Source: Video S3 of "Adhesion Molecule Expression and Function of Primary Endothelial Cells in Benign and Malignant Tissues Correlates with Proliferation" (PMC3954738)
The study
The authors isolate endothelial cells, the cells that line blood vessels, from mouse heart, lung, repair blastema (healing tissue) and tumors. They use a CD31 antibody and magnetic beads that are afterwards released, then compare the cells' surface markers and behaviour in culture.

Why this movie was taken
It is the tumor-cell film in a set of three; the others show the heart endothelial line H5V and primary heart endothelial cells. The tumor is probably B16-F0 melanoma, as in the matching figure, but the caption does not say. About 10,000 cells were seeded in a culture-insert dish in endothelial growth medium with 10% serum and allowed to attach before filming. Single panel, grey transmitted light (looks like phase contrast), with no fluorescent marker mentioned. The film covers 33 h, played at 30 frames per second; the interval between images is not given. No clock or scale bar is visible.

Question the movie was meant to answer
How do endothelial cells isolated from a tumor behave in culture over this period, in terms of movement and division?

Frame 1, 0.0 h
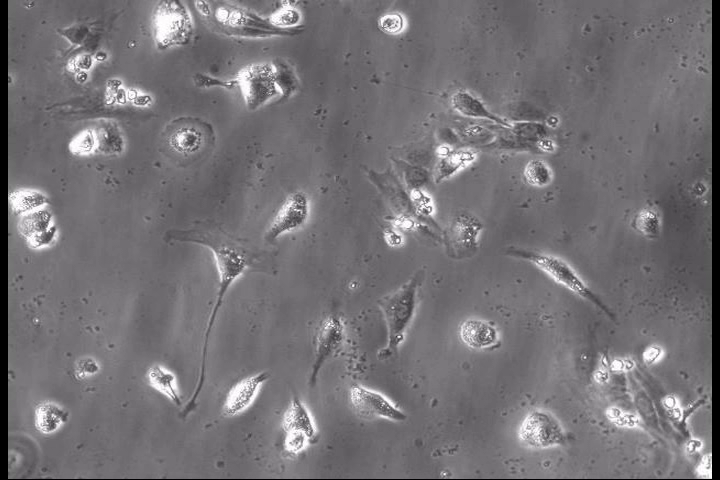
These are tumor-derived endothelial cells, taken out of the vessel wall and selected by CD31, an adhesion molecule at endothelial cell contacts. In a vessel, such cells form a thin, mostly quiescent monolayer held by cadherin junctions, and growth factors such as VEGF can loosen them to migrate and divide. Here sparse seeding, serum and growth medium remove most contact restraint, so the film tests how readily they crawl and proliferate.

The culture has attached but is far from a monolayer, and its cells are in very different states of spreading. One cell is strongly polarized, with a broad, thin lamella at one end and a long, thin process at the other, probably a retraction tail left by crawling. A neighbor has spread evenly in all directions, its thin skirt surrounding a granular center, so it has no evident front yet. Others are spindle-shaped, or compact and bright because they are still thick. A few flat cells touch in loose groups, with small refractile bodies on or beside them that may be dying or poorly attached cells. The granules are probably vesicles, lysosomes or lipid. Shape alone cannot confirm that every cell is endothelial, nor does brightness alone identify mitosis; one still image shows neither movement nor division.

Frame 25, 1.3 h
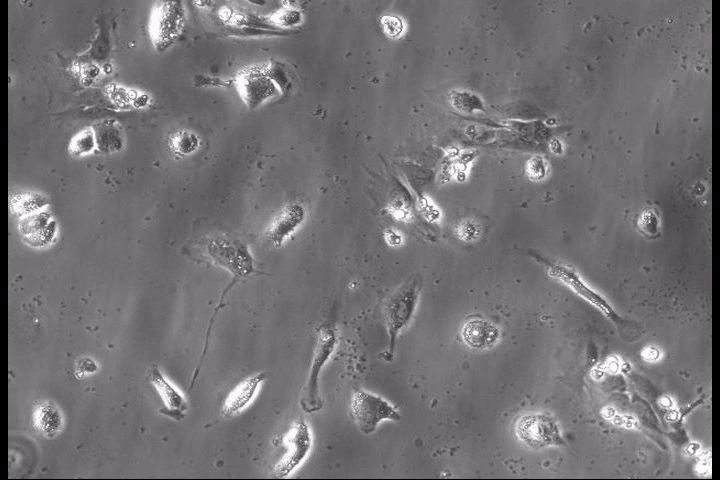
The isolated cells are actively crawling, though unevenly: within 1.3 h several push out fronts while the rounded cells and clumps stay nearly in place. The spindle cell beside the loose group shows the cycle best. It spreads a thin fan at one end, its granular body follows, and its rear narrows, consistent with Rac-driven actin assembly in front and myosin contraction behind. Lower in the field, another cell's thin process widens into a similar foot, so a slender extension can become a leading edge.

The long-tailed cell draws in part of its lamella while its tail thins and its far end pulls back, supporting the retraction-tail reading. Its neighbor pushes a rounded lamella up to it, then withdraws within about half an hour, possibly contact inhibition of locomotion.

The evenly skirted cell was not stably spread: its skirt collapses, re-forms and collapses again, so adhesion there is probably short-lived. No division is visible.

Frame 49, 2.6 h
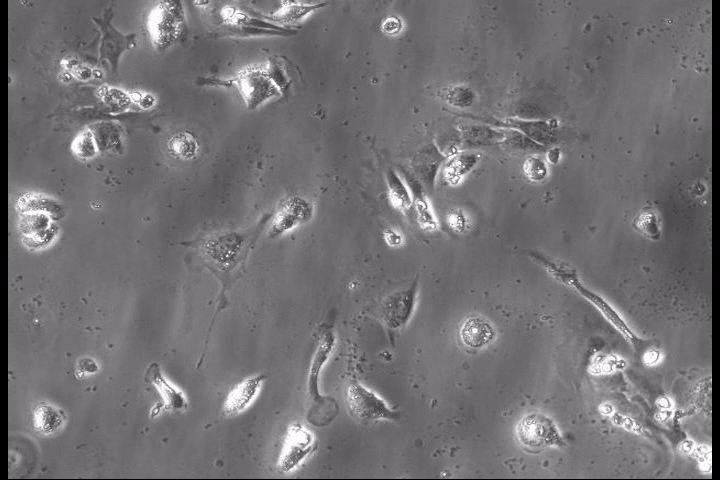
The cells keep crawling, but many change front rather than hold a course, so polarity is still unstable. The spindle cell beside the lower-right group is the most directional: its fan narrows, its granular body slides forward, and its front reaches the bright cell at the group's edge. Its rear stays anchored, so it lengthens instead of fully translocating; adhesion release probably lags behind pulling.

The lower cell's small foot has grown into a broad rounded lamella while its body remains narrow. In the lower-left spindle, the spread end switches to the opposite pole, suggesting that Rac activity has moved there.

The long-tailed cell pulls its tail tip in by about a fifth of the tail's length, mostly at 1.5–1.8 h. The tail base widens into a lamella, and by about 2.0 h a new process reaches the neighbor, so the earlier withdrawal did not keep them apart. The tail is therefore not simply passive trailing membrane.

A pear-shaped cell above the central group draws its stalk away from the group by about 1.8 h and rounds up, so some early contacts are being given up. Two rounded cells again spread and retract thin skirts within about an hour, without traveling. No division is visible.

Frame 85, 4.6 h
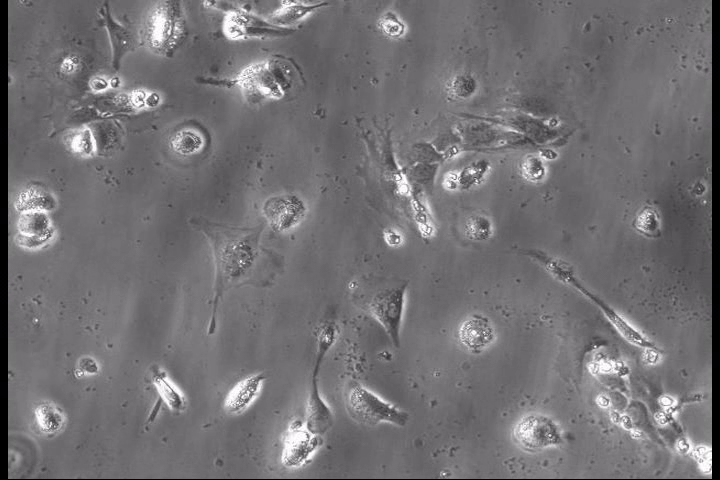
The cells are spreading further and reorganizing their fronts, with little net travel. The long-tailed cell puts out small protrusions on the side facing away from its tail's left edge from about 3.3 h, and these broaden into a new lamella by 4.6 h. Meanwhile its tail swells briefly into a foot, then shortens, so rear retraction is probably releasing membrane and actin for competing fronts.

In the central pair, one bright spindle flattens and sends out a branched front, while a nearby rounded cell grows a skirt around 3.6 h and remains flatter and darker, a lasting gain in adhesion. By contrast, the rounded cell at upper left spreads at 3.3 h, collapses, and spreads again at 4.3 h, so its protrusions still fail to stabilize.

The lower cell's lamella reaches the bright cell below and stays there rather than recoiling, its middle thinning as cytoplasm fills the front. Contact inhibition is therefore not uniform here. The anchored spindle advances only slightly. No division is visible.

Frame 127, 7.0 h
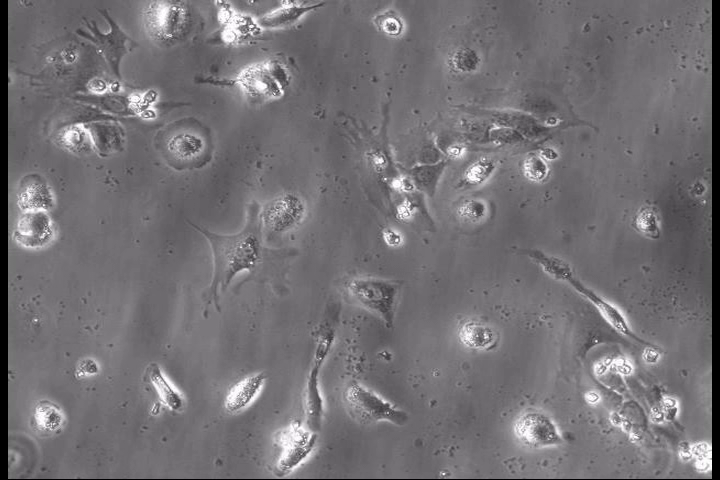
The cells are converting transient protrusions into broader adhesion, and several repolarize without traveling far. The lower cell is the clearest: its lamella still touches the bright cell but narrows, while a thin new front grows from the opposite pole by 7.0 h. That qualifies my earlier reading: contact did not cause quick recoil, but a slower contact-guided repolarization is possible.

The long-tailed cell shortens its tail further, and its edges bow inward between several pointed corners. Actomyosin is probably pulling between separate adhesions, with competing fronts holding the cell in place. The triangular cell below it draws in its pointed end and broadens at the other.

The upper-left rounded cell spreads at 5.8 h, contracts by 6.2 h, then regains an even wider skirt, so adhesion may be gaining ground. Nearby, a flat cell enlarges and its neighbor branches. The central group also flattens and extends along shared edges, whereas the anchored spindle is stalled. No division is visible.

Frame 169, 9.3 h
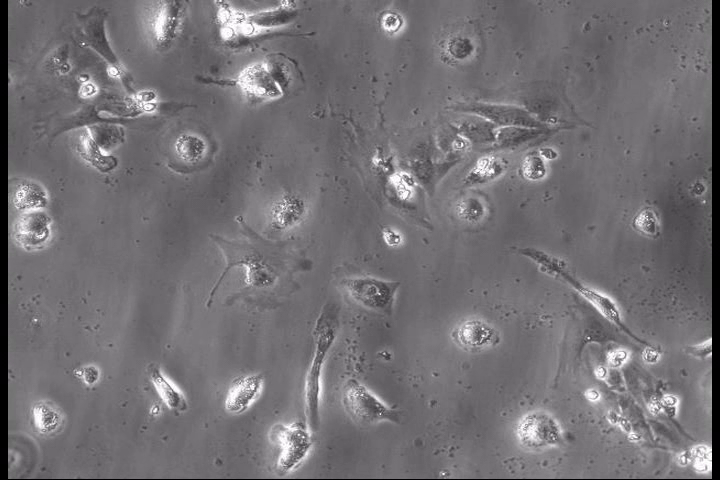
The cells are still trading one front for another, but some are now settling on a direction. The formerly long-tailed cell is clearest: its process beside the rounded neighbor breaks into ruffle-like folds around 8.1 h and withdraws to a thin strand, as a lamella broadens on the far side. Its granular body shifts toward that lamella, leaving a concave edge and narrow tail behind, as if Rac-driven protrusion has begun to outcompete the other corners.

The upper-left rounded cell still pulls its skirt in, at about 7.2, 7.8 and 9.0 h, and spreads again each time within roughly half an hour. These retractions are less complete than in the first hours, and between them the widest part moves around the edge, so adhesion may have improved but polarity has not; the cell hardly travels.

Next to it, a flat cell spreads a lobe from about 8.1 h into a wide fan, and one of the paired cells elongates around its partner. The bright boundary between that pair has been there since the first frame, so it is not evidence of cytokinesis. The lower cell keeps its newer front and its contact with the bright cell. No division is visible.

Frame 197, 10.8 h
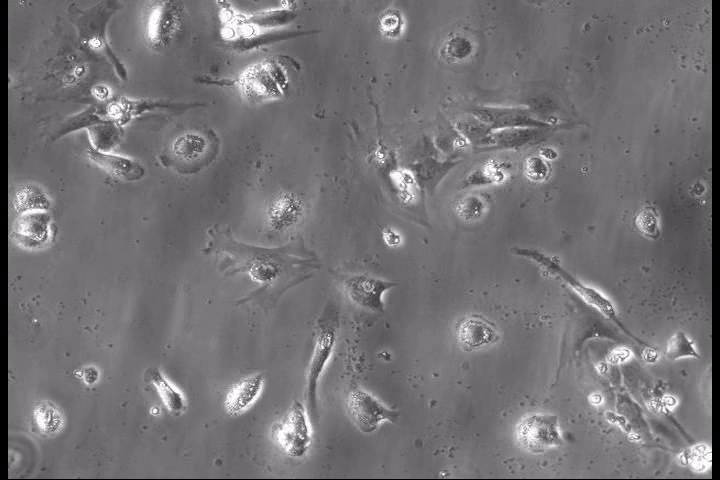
The tumor-derived cells keep switching polarity, and the formerly long-tailed cell now does so most clearly. It reels in its narrow tail between 9.3 and 10.3 h, then from 10.5 h pushes a ruffling lamella from that same side, while its opposite lamella narrows into pointed ribs. I was wrong that it was settling on a direction. Tail release probably freed membrane and actin for a new Rac-driven front, though the body has hardly moved.

In the upper-left group, the cell that had wrapped around its partner swings outward, pushing a blunt front toward the skirted cell while its rear stays linked to the partner. The flat cell above loses contact with the bright cluster, and its thin process becomes a thicker, blunt end. The skirted cell keeps a full skirt, supporting more durable adhesion without polarity.

A compact triangular cell crawls in beside the lower-right group within about an hour, showing that motility varies widely. No division is visible.

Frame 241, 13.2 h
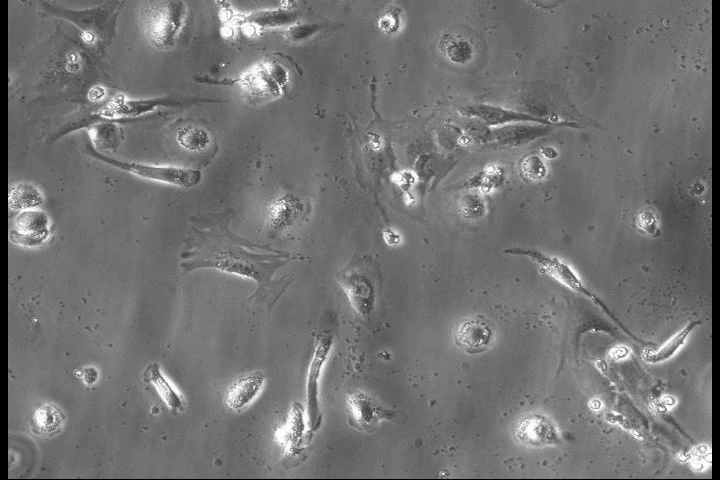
The tumor-derived cells are now turning protrusion into some real displacement. The cell that swung out of the upper-left pair advances steadily, its blunt front leading and granular cytoplasm following, while the rear stretches to a thin tail still attached near its partner. By 13.2 h its tip reaches the edge of the skirted cell. That cell's skirt had gathered into a lobe on the far side by 11.6 h, then shifted around the edge, so it polarizes only briefly and barely travels.

The formerly long-tailed cell expands its renewed lamella into a broad fan. Its body follows and flattens along a concave edge, probably under actomyosin tension, so the front is now better coupled to the body.

The anchored spindle reverses: its body slides back toward its old rear while the opposite process thins but stays attached. Its stall was probably a tug-of-war between two adherent ends. The compact triangular newcomer stretches into a spindle beside the lower-right group. No division is visible.

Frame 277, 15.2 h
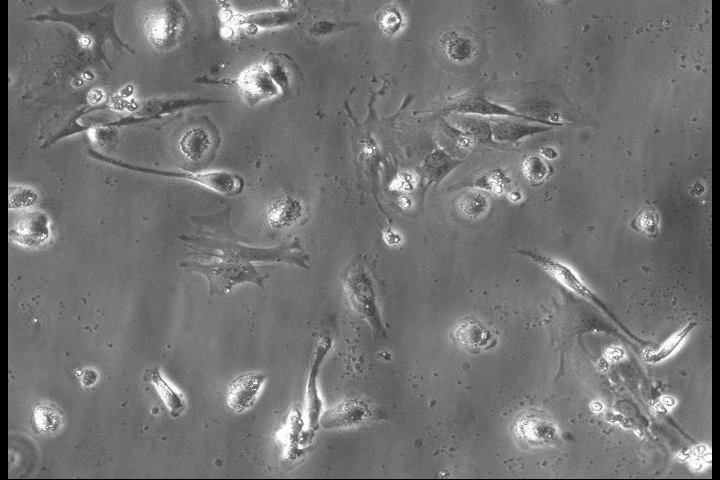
The tumor-derived cells now show both outcomes of polarity: one keeps a single front and travels, while another lets several fronts compete. The cell that left the upper-left pair moves on past the skirted cell, about one body length in 2 h. Its cytoplasm gathers into a compact, blunt head, and its tail thins but stays anchored near the old partner, so persistence is good while rear release lags. Meeting the skirted cell did not turn it back.

The formerly long-tailed cell repolarizes again. Its forked lower process narrows and is drawn in by about 14.6 h, while small lamellae bulge from the smooth concave edge and the opposite process widens into a foot. Loss of that adhesion probably relaxed local actomyosin tension, letting Rac-driven actin assembly start there. Its body barely travels.

Near the lower cell, a neighbor spreads a round lamella against it by 14.2 h, then elongates while still touching. In the central group, one cell extends several branched processes. No division is visible.

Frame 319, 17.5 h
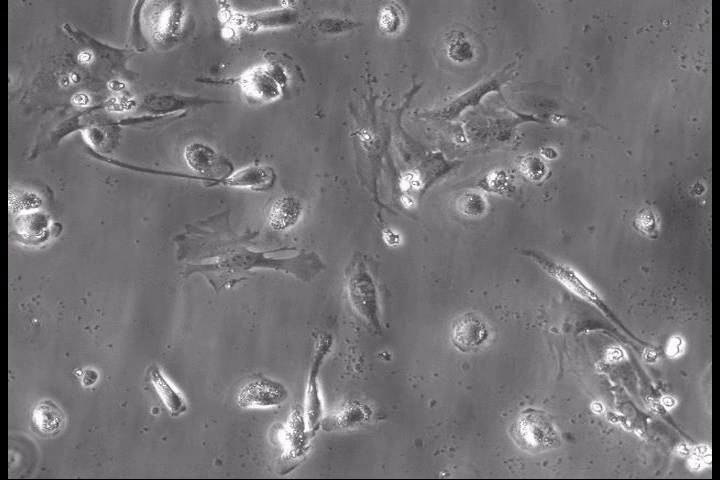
The tumor-derived cells show fronts being both captured and pulled apart by contact. In the upper-left skirted cell, the widest lamella sweeps around the edge from about 15.6 h, reaches the side facing the migrating cell by 16.4 h, and touches its rear by about 17.0 h. The granular body then becomes oval and leans toward that contact. Lamellipodia that travel around the perimeter are known in other cells, and one that is stabilized can set direction [PMC3914813]; here, adhesion to the neighbor may have steadied it. The migrating cell advances about a third more slowly than in the previous two hours, its head briefly fanning out near 16.0 h while its tail stays anchored, so tail tension may be a brake.

In the central group, the spindle along the upper edge lifts away from its neighbors from about 15 h. Their shared border opens into an arched gap by 16.4–17.5 h, spanned only at its ends, while the flat cells below spread lamella into it. Contacts in the group are being remade rather than fixed.

The formerly long-tailed cell broadens both opposed lamellae as its body lengthens between them, again with little travel.

The slender newcomer beside the lower-right group rounds abruptly between 16.0 and 16.4 h and stays compact and bright. Mitotic rounding is possible, but its small, irregular outline also fits detachment or early death. No daughter cells are visible.

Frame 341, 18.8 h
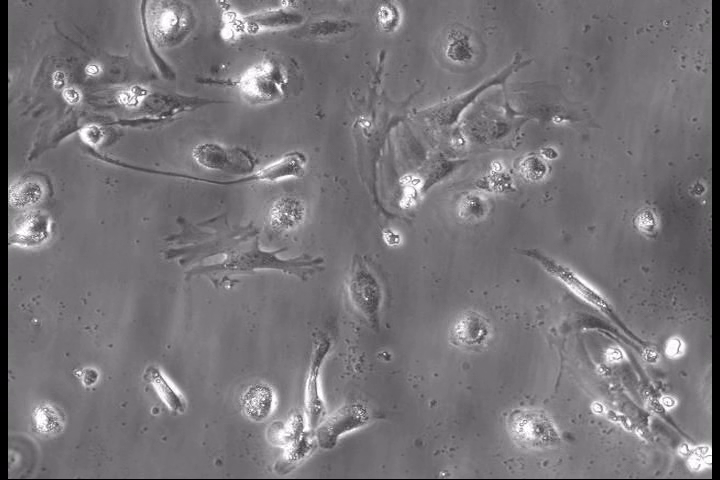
The migrating cell is choosing between competing fronts, and this time the choice sets its course. Its blunt head widens into a two-cornered fan by 17.9 h. The corner away from the skirted cell's lower neighbor then takes over, and from 18.4 h the body narrows and slides into it. The cell moves faster here than in the previous two hours, so the split front did not slow it. Rac-driven actin assembly was probably briefly split before one zone won. The tail lengthens and bends rather than pulling straight, so it may adhere along its length; that weakens my idea of a single taut anchor acting as a brake.

The skirted cell keeps its lamella on the side toward the migrating cell, and its body edges after it, supporting contact-steadied polarity. Its waist by 18.8 h separates granular body from thin lamella, and is not cytokinesis.

The formerly long-tailed cell's fan breaks into finger-like ribs as the membrane between them draws back, probably between lasting adhesions. Beside the lower cell, an oval neighbor rounds up while another thickens and lengthens. A slender process also extends beside the top rounded cell.

The newcomer that rounded near 16.2 h is still one compact bright body more than two hours later, with no split. That is too long for ordinary mitotic rounding, which favors detachment or death. No division is visible.

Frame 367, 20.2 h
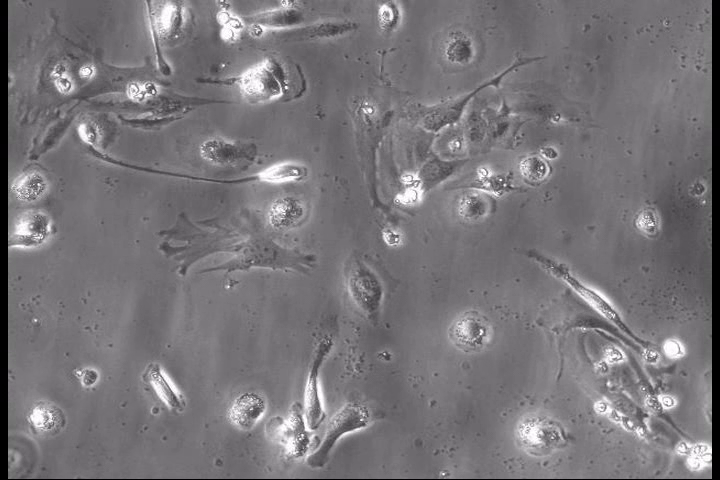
The cells keep protruding, but forward travel stops in the best migrator. The migrating cell creeps forward until about 19.6 h, then draws back to where it began the interval: its blunt head contracts into a brighter, tapered spindle while the long tail holds. The compact body at the tail's far end, with its thin skirt, is the old partner, which has sat there since the pair separated. It is therefore a separate cell and not a second front of the migrating one.

The skirted cell still protrudes toward the migrating cell. Its lamella ruffles and narrows, but the granular body inches after it, so polarity outlasts the changing front.

The formerly long-tailed cell raises a corner toward its rounded granular neighbor by 19.3 h, then fills the concave edge with lamella by 20.0–20.2 h. Local tension probably gave way to actin assembly. The bright cell above re-forms the thin rim opposite its slender process by 20.2 h. That rim has come and gone since about 2 h while the cell stayed in place, so it is another unstable protrusion and not a new polarity. No division is visible.

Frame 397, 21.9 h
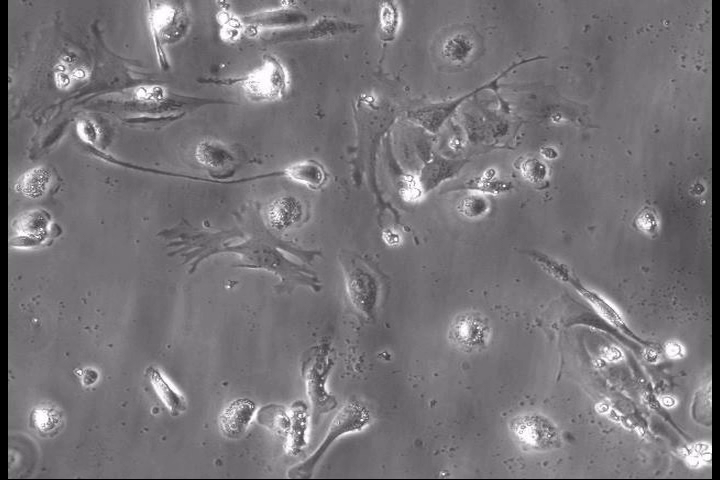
The migrating cell moves forward again, so its earlier contraction was a pause rather than a loss of polarity. Its tapered head broadens to a blunt front by 21.9 h and gains a little under half a head length, while the tail stretches and its far end stays fixed beside the old partner. Rear release still lags.

The skirted cell loses its steady heading: its lamella thins by 20.7 h, re-forms, then swings round to touch the migrating cell's tail by 21.9 h, and its granular body slips back slightly. Contact may bias its front, but does not lock it. The bright cell above lets its rim fade by 20.7 h and regains only a narrow one, continuing its cycle without travel.

In the lower group, the upright spindle shortens and thickens abruptly after 21.6 h, pulling in its lower end, probably as adhesion there fails. Its neighbor drives a long process, tipped with a rounded foot, beneath the clump while its granular body stays behind; the process is a leading extension rather than a trailing tail. The clump beside them loosens into distinguishable bodies. That looks like cells spreading apart; no division is visible.

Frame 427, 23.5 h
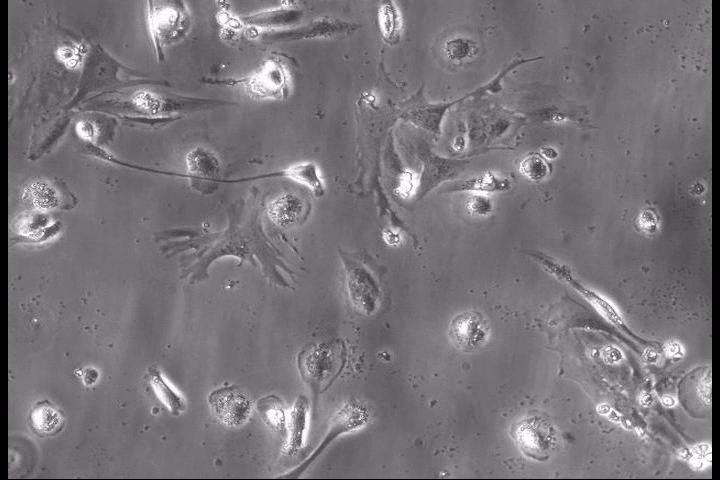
The skirted cell turns its touch on the migrating cell's tail into a crossing. Its lamella passes the tail by 22.4 h and is still beyond it at 23.5 h, with the granular body edging after it. The tail keeps its course, so it is neither a barrier nor a stop signal. The lamella has probably slipped under or over a partly lifted process; phase contrast cannot show which. Meanwhile the migrating cell's head splits into two corners with a concave edge between them and gains little ground, as competing fronts again cost it travel.

In the lower group, the shortened spindle repolarizes quickly: between 22.1 and 23.0 h its upper end opens into a rounded fan around the granular body, leaving a thin tail below. Its lower end was therefore not fully released, as I had suggested; the contraction preceded a new front.

The formerly long-tailed cell draws back its ribs below the granular neighbor while its concave edge deepens into an arc, probably under actomyosin tension. No division is visible.

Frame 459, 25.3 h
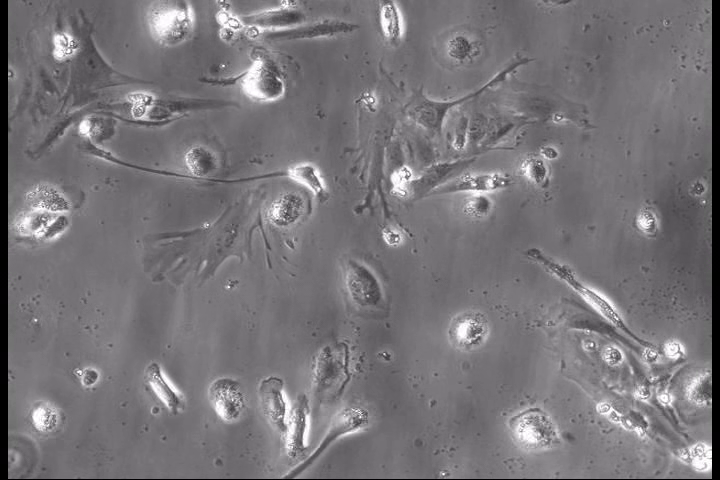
The formerly long-tailed cell moves its protrusion to one side. Between its ribs facing away from the granular neighbor, lamella fills in from about 24.1 h until they merge into a nearly continuous fan by 25.3 h. The ribs were probably adhesion-anchored scaffolds between which Rac-driven actin could advance again. Beside the neighbor, meanwhile, its extensions thin into separate strands, probably retraction fibers, and the deep concave arc opens out. The cell is again repolarizing more than traveling.

The skirted cell withdraws the lamella that had crossed the tail by about 24.6 h, and its body slips back. A faint skirt then spreads on the opposite side, so the crossing was only a probe. The migrating cell loses one of its two head corners between 24.2 and 24.9 h; the head draws out into a narrow bar bent past the granular neighbor, with almost no gain and its tail still attached.

The slender process beside the top rounded cell disappears by 24.7 h, leaving the cell rounder. In the lower group, one small cell elongates while the fan-shaped cell's smooth rim becomes ruffled. A large rounded cell that has come in beside the lower-right group spreads a broad skirt until it meets the group's edge. No division is visible.

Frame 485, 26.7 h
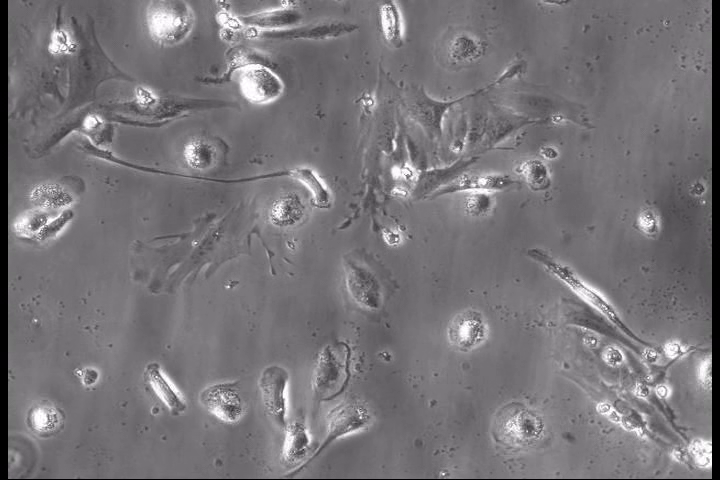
The tumor-derived cells keep making new fronts, and the clearest gain in adhesion is in a rounded cell beside the lower-right group. Its ruffled rim lifts into a one-sided lamella from about 26.0 h, and by 26.7 h the lamella is broad and the granular body flatter and less bright, as if Rac-driven protrusion has found lasting attachment. The body also shifts toward it by about a fifth of its width, letting go of the spot its pointed end had held since the start. The large cell at that group's outer edge shifts away, leaving a thin arched process still attached to the group, so its rear release lags too.

The formerly long-tailed cell pushes its fan farther. The leading margin stays continuous and ruffles, while open slits lengthen between ribs along the fan's flanks, so the fan is holding even though the sheet is not complete. The forked strand beside its granular neighbor stays in place, as expected of a retraction fiber still stuck down at its tips.

The anchored spindle's free end tapers to a thread by 26.0 h, then reopens as a small foot. The migrating cell's head keeps its narrow, bent shape with little advance. No division is visible.

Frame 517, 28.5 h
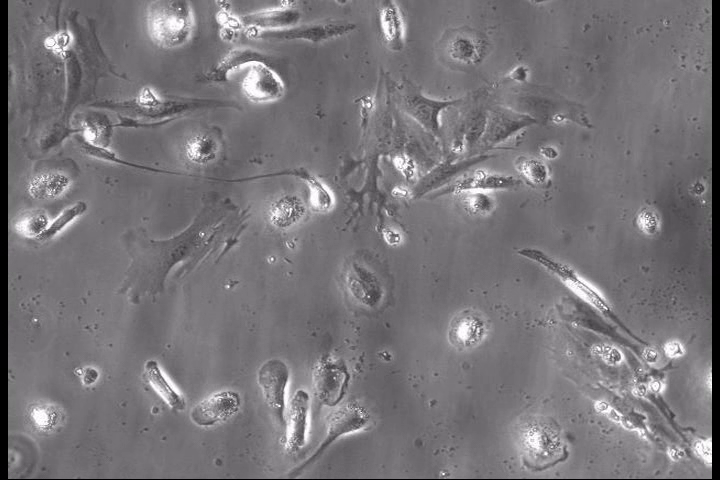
The tumor-derived cells pass through repeated cycles of adhesion and release, and the rounded cell beside the lower-right group shows the rhythm best. It holds a wide lamella at 27.0 h, pulls back to a brighter mound by 27.3–27.4 h, and spreads again at 27.6–27.8 h. The lamella then sweeps round the cell, narrowing as it goes, and faces nearly the opposite way by 28.5 h, with the body following it back. I was wrong to suggest lasting attachment; protrusion probably keeps outrunning adhesion while the front circulates. The anchored spindle's free end likewise tapers to a thread, then regains a foot.

The forked strand beside the formerly long-tailed cell's granular neighbor snaps at about 27.3 h, and the piece left behind rounds into a small bead, which confirms that it was a retraction fiber. On the opposite side, the last separate upper rib is absorbed into the lamella behind a smooth concave edge, as though rear release supplies the front.

The arched process at the lower-right group's edge shortens toward the group, so it may belong to a group cell rather than be the outer cell's tail. The migrating cell's head contracts into a compact drop with little advance. No division is visible.

